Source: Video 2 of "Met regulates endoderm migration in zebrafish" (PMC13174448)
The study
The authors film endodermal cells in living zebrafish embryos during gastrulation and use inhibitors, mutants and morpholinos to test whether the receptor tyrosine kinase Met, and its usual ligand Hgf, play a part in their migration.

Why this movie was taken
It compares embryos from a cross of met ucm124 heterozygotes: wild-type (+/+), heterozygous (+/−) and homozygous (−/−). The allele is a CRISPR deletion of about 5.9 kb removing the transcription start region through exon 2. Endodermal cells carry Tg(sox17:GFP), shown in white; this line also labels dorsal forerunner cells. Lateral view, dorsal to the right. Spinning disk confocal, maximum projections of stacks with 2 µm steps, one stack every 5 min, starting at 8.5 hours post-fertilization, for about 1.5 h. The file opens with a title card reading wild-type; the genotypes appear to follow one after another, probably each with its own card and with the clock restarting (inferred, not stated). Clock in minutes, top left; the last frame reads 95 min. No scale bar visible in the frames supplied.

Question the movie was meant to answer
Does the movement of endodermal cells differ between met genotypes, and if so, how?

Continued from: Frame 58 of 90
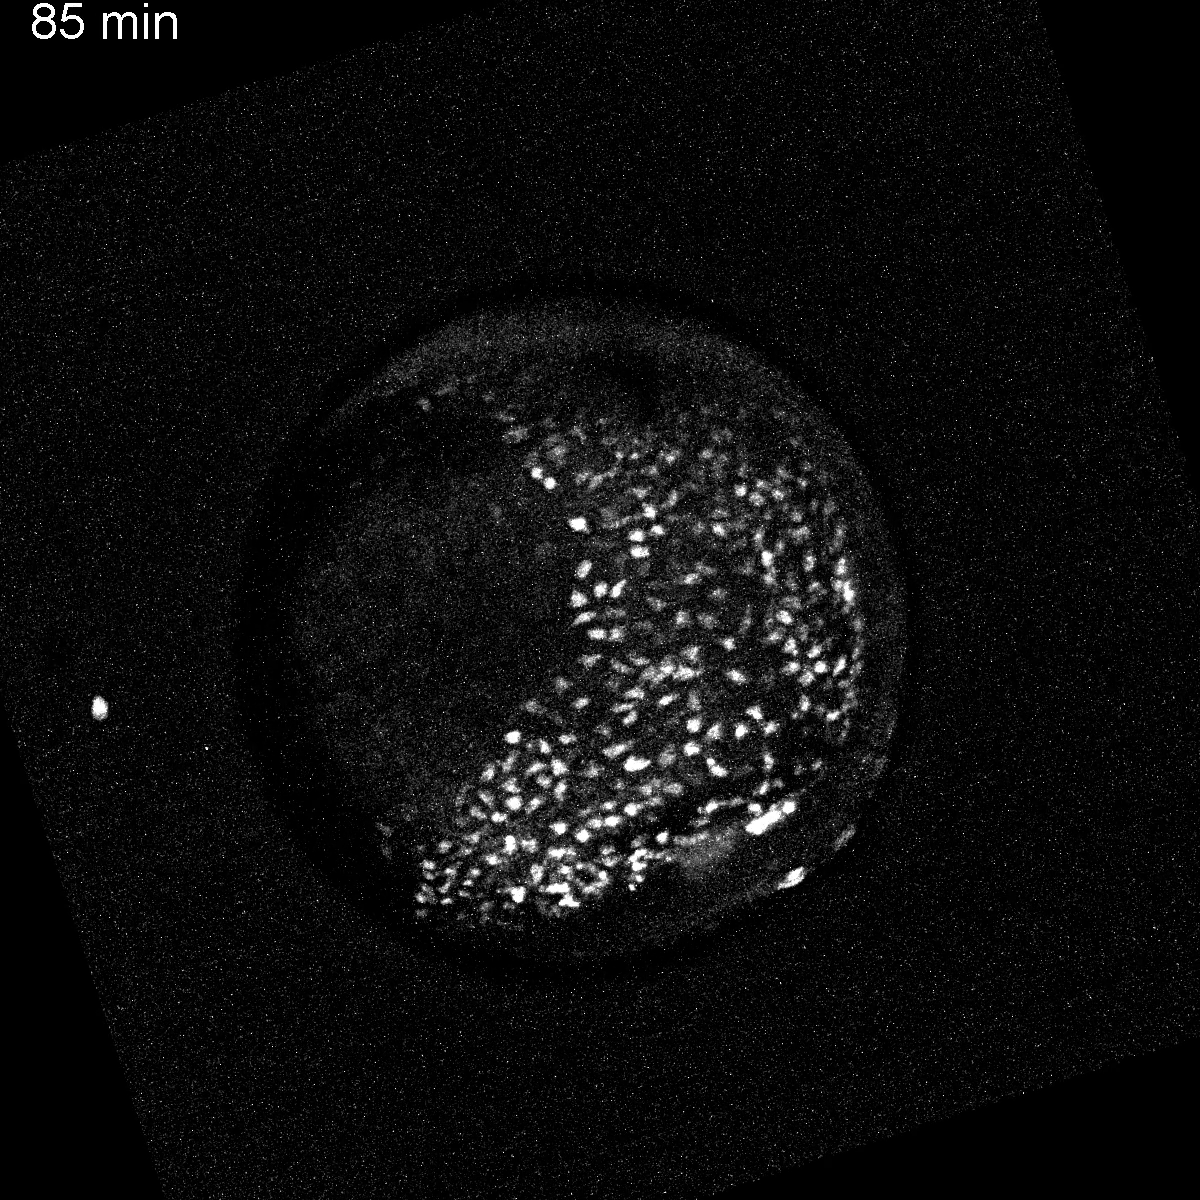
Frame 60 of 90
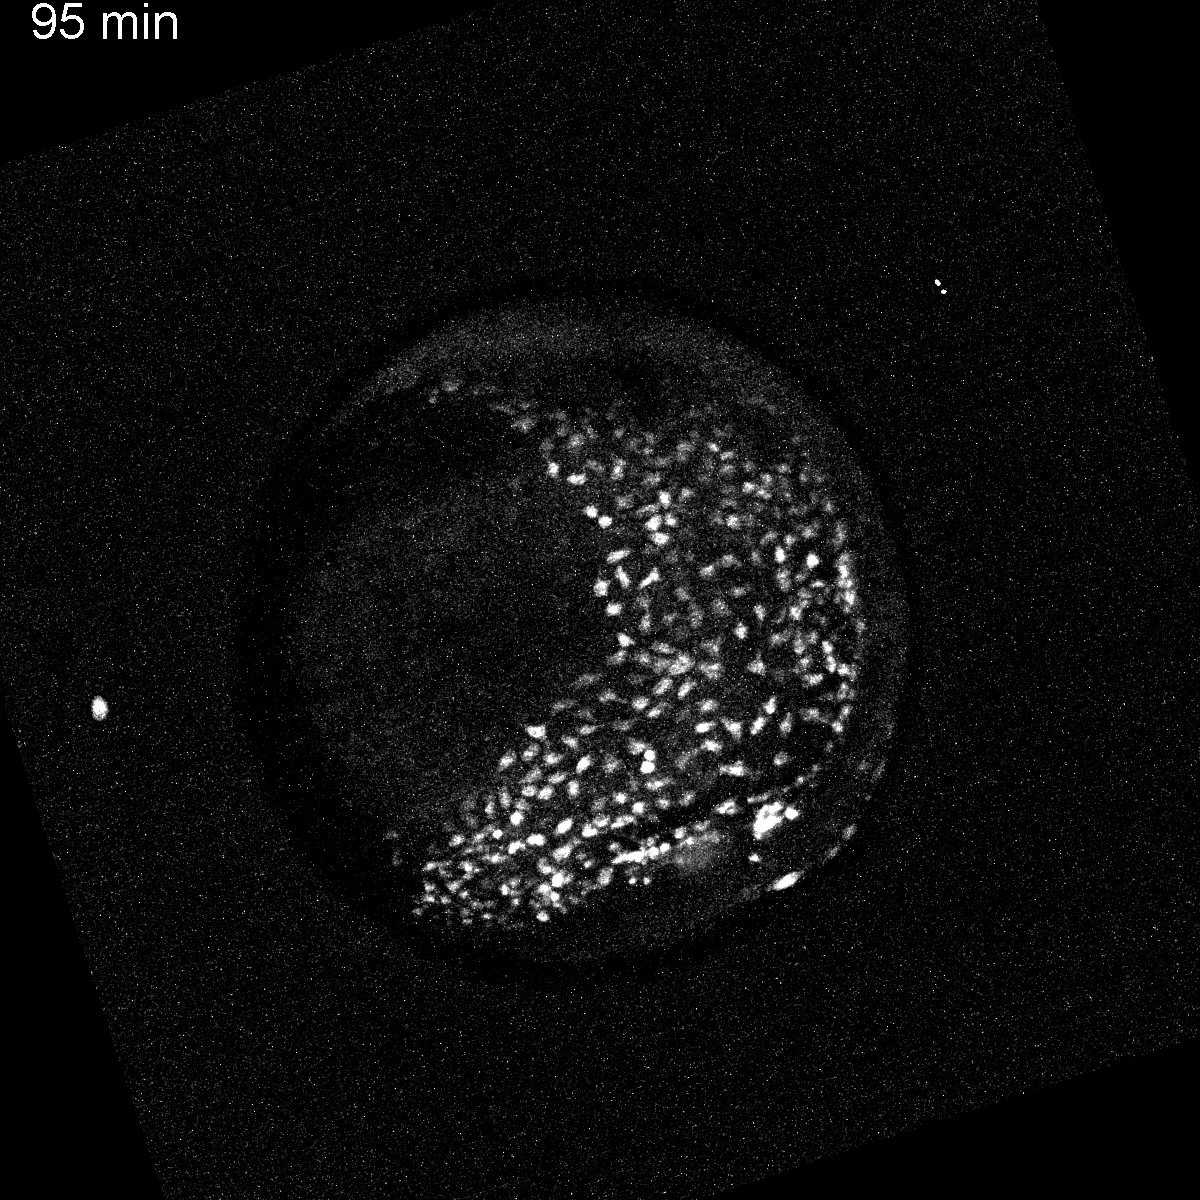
Endoderm with one working met copy finishes its sequence still converging, with no obvious slowing at 95 min. The mid-lateral edge advances dorsally and slightly animalward in two similar steps, while cells of the ventral tip move at about a third of that pace. The four daughters inside the edge cover about four-fifths of the edge's distance, so the edge keeps closing on them, as a dorsalward fall in speed would predict.

The mid-lateral straggler was indeed entering mitosis: it is round at 90 min and a pair by 95 min, and it keeps almost the edge's pace throughout. A ventrolateral cell follows the same sequence. The animal-most daughters have separated and one is elongated again, probably resuming protrusion within 10 min. The marginal clump, possibly forerunners, changes from a bar to a rounder cluster.

The endpoint is a concave, dorsally crowded band like the wild-type's, but wider. Over the whole 95 min the edge covered about as much ground as in the wild-type, starting slower, ending faster and heading partly animalward, so one met copy suffices for sustained convergence here. The slower start could reflect stage as easily as dosage.

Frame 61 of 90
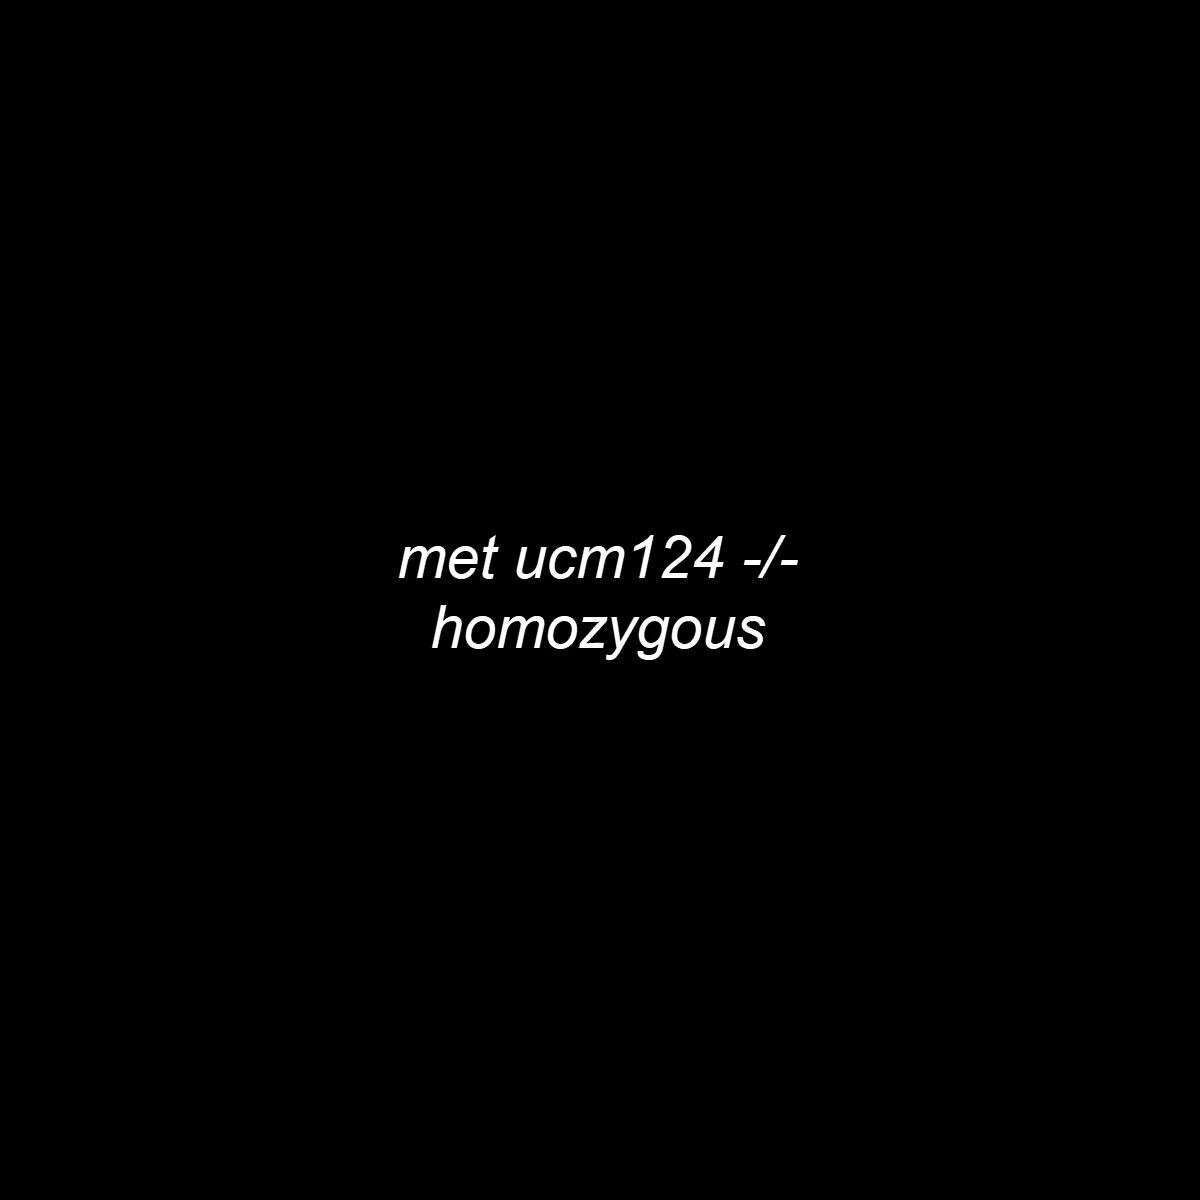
The movie now turns to a sibling embryo with both copies of met deleted, the decisive test of whether the endoderm needs the receptor; the card shows no cells, so their behaviour is still unknown.

If Met drives migration, these cells should move more slowly, wander more or extend fewer protrusions, leaving the lateral edge advanced less from its own start after 95 min. If Met mainly guides direction, speed could stay normal while paths become less dorsal. The heterozygous embryo started slowly and then caught up, so a slow start alone would not be diagnostic; pace should be followed through the whole sequence.

A normal result would argue that Met is dispensable for convergence, with few ways to hide a role. Maternal mRNA is unlikely, since met is reported to switch on only after endoderm specification [PMC13344959]. Compensation triggered by decay of mutant mRNA is also unlikely if the deletion leaves no transcript, as promoter-removing alleles in worms did not trigger it [PMC6968918]. Related receptors, or carriage by mesoderm, could still mask a motility defect, so cell shape and uneven movement matter as much as the edge's advance.

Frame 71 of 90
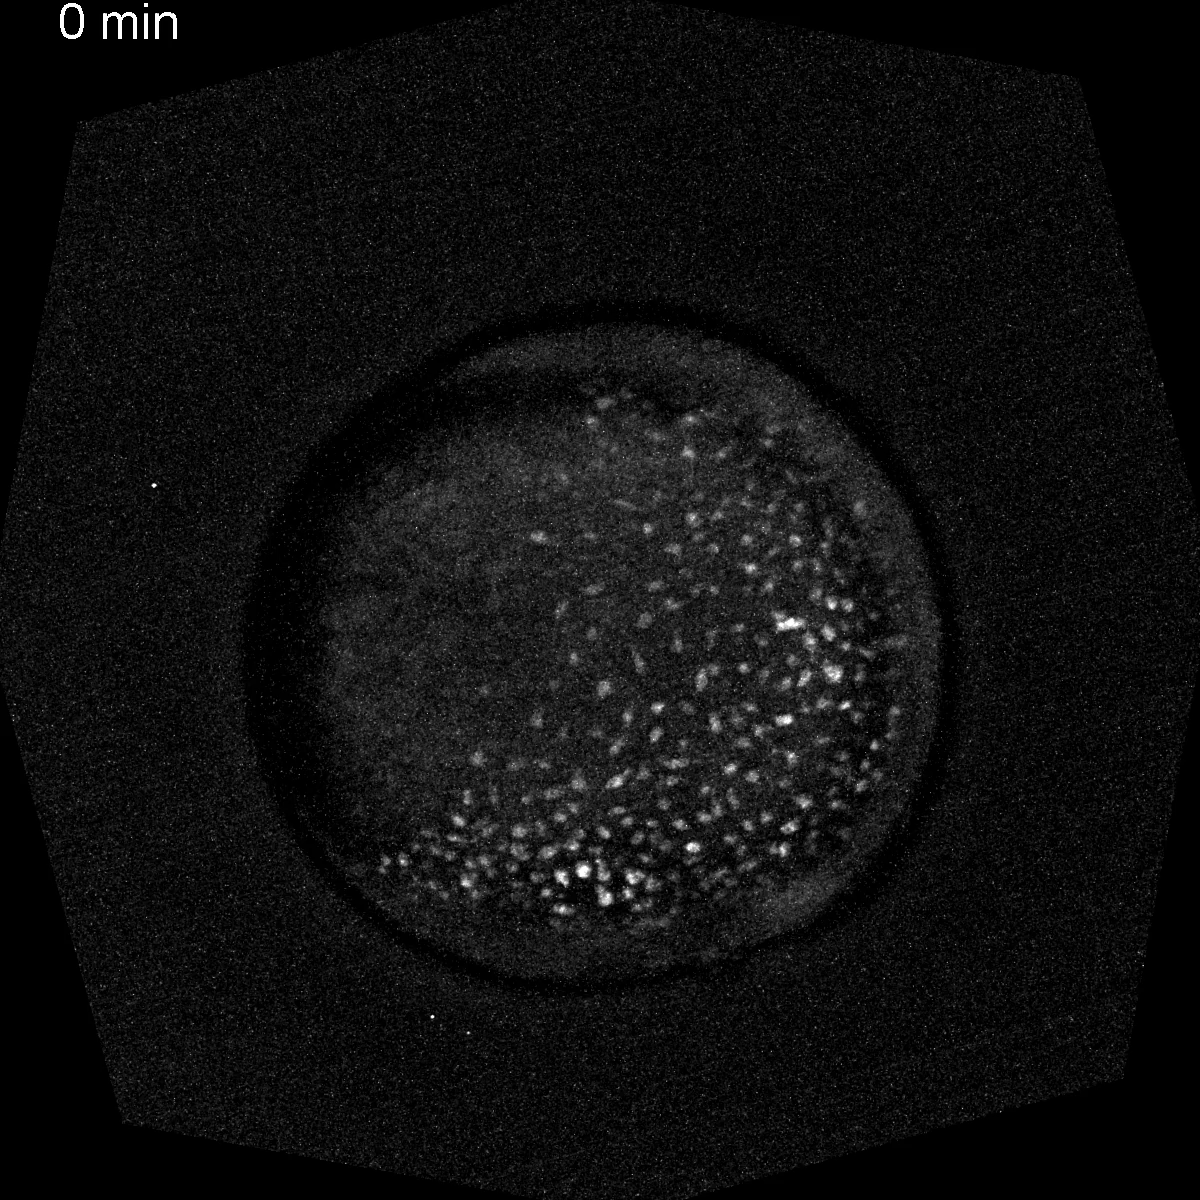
The endoderm lacking zygotic Met has still been specified, internalised and dispersed by the start of filming. Separate cells reach well toward the animal pole dorsally, thin out laterally and crowd along the ventrolateral margin, leaving the ventral-animal region nearly empty. This is broadly the starting pattern of both siblings, so early spreading does not visibly require zygotic Met here, although maternal product may still contribute.

Several lateral cells are elongated in differing directions, including a thin one near the animal-most edge, which suggests that cells without zygotic Met can still polarise and protrude; one frame cannot show whether they move normally.

The lateral border already bends inward somewhat, which could reflect a slightly later stage or different mounting, so progress must be measured from this embryo's own start. No tight forerunner cluster is clear at the dorsal margin. The bright, rounded cells midway along the margin are loosely spaced; some may be dividing, but their identity is uncertain.

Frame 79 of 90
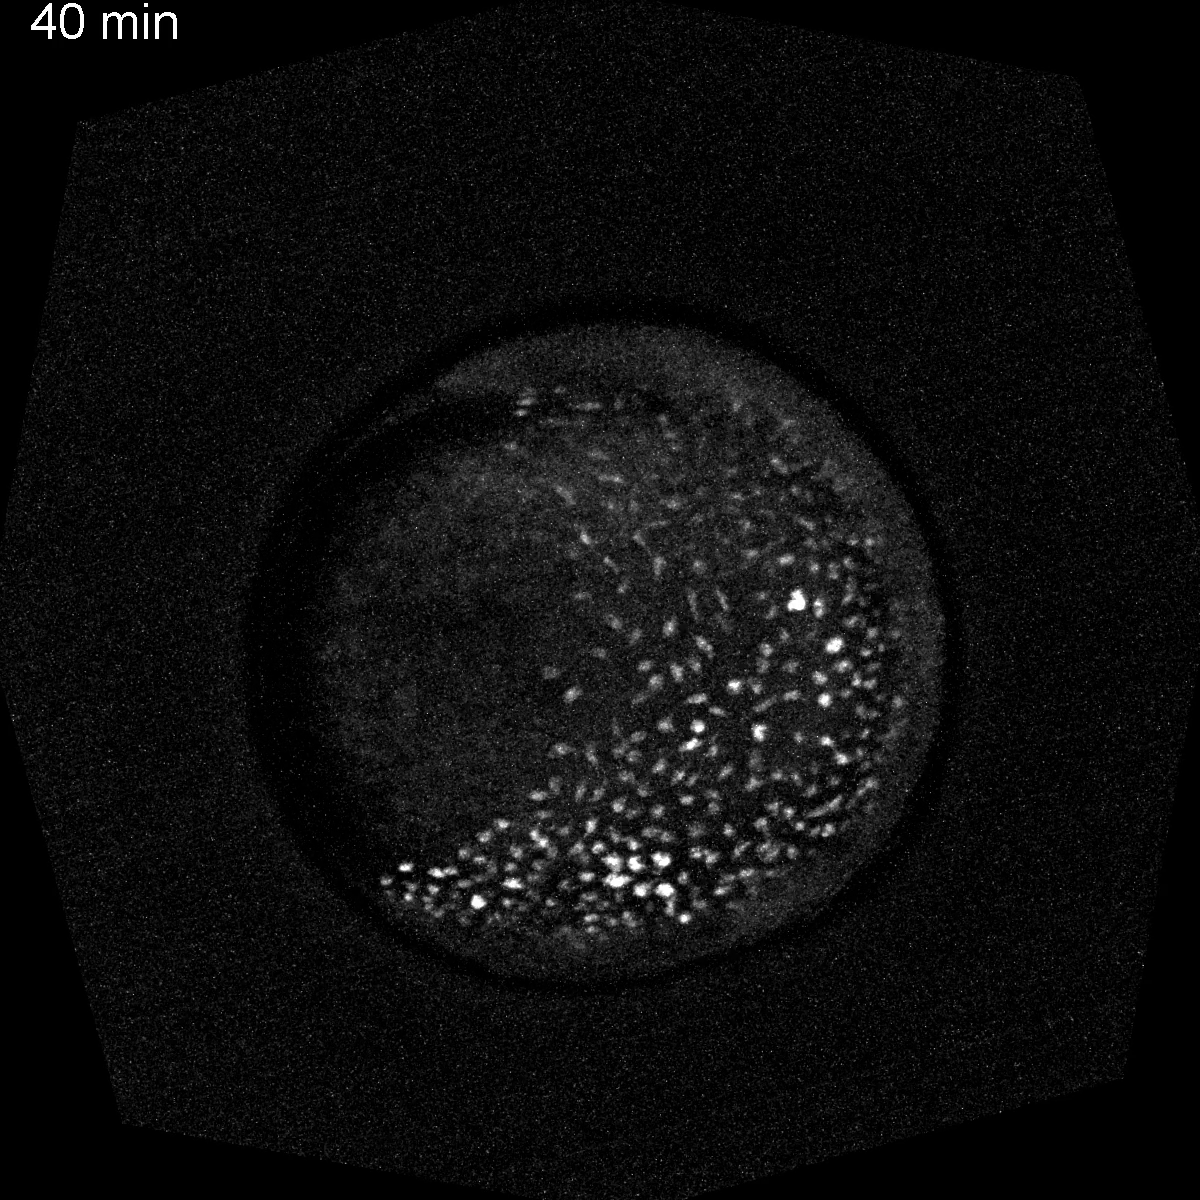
Endoderm without zygotic Met is moving by 40 min, but slowly and as much animalward as dorsally. Mid-lateral edge cells cover about 0.9% of the embryo diameter per 5 min, against about 1.5% in the wild-type, and many cells deeper in the band travel mainly animalward. Their paths wander more than wild-type ones. The concave border deepens only a little. The heterozygote began as slowly but had sped up by 20–40 min, which these cells have not. Loss of Met could delay directed migration, but an earlier stage or tilted mounting could give the same result.

The ventrolateral tip stays in place, yet cells within it move dorsally at about the mid-lateral edge's dorsalward pace, so others probably replace them from farther ventrally. A sparse file at the animal-most end lengthens clearly past its starting reach, farther than the wild-type file did.

From about 20 min, many animal-lateral cells become long and thin, one as a drawn-out curved streak at 25 min. Strong protrusion evidently persists, though some of the stretching could reflect tissue flow.

Division continues too: an edge cell is round by 15–20 min and probably a pair by 25 min; a bright dorsolateral cell rounds by 35 min and looks two-lobed by 40 min. The bright mid-margin cells pack more tightly, but their identity remains uncertain.

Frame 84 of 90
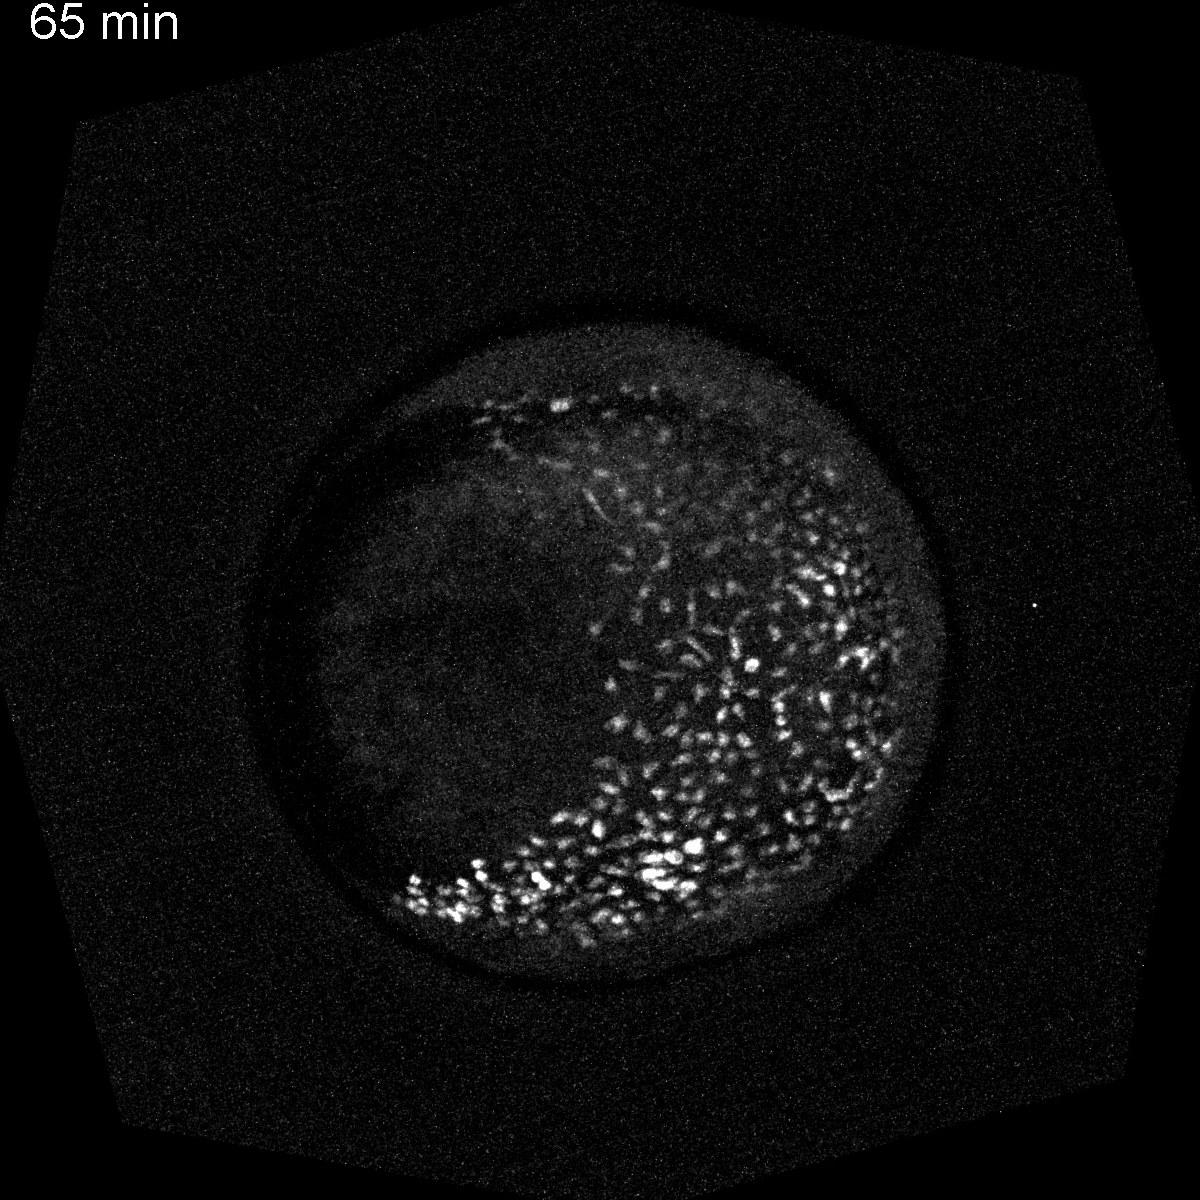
Endoderm without zygotic Met picks up speed and turns more dorsally through 65 min. The mid-lateral edge rises from about 0.9% to well over 1.2% of the embryo diameter per 5 min, its dorsalward share grows, and the concave border deepens. Cells of the crowded ventrolateral tip keep a steady pace and now fall to roughly half of the edge's dorsalward advance or a little more. Acceleration of convergence therefore does not need zygotic Met here, though it came later than in the heterozygote.

From about 50 min, lateral cells several rows inside the edge elongate and gather into a loose star around a common focus, clearest at 60–65 min. Several divisions cluster beside it: two neighbours round up and split at about 45–55 min, and by 65 min one cell is still round close to the focus and another has just divided. Rounding neighbours may crowd or pull on these cells; contact through long protrusions, or a local inward pull by mesoderm or yolk, could also produce the star. One embryo cannot tie it to Met loss.

One long process appears at 45 min, and a thin animal-edge cell stays drawn out while drifting dorsally, so elongation and probably protrusion persist. The two-lobed dorsolateral cell was indeed dividing: its daughters separate by 50 min. An edge straggler rounds at 45 min and probably divides by 55 min.

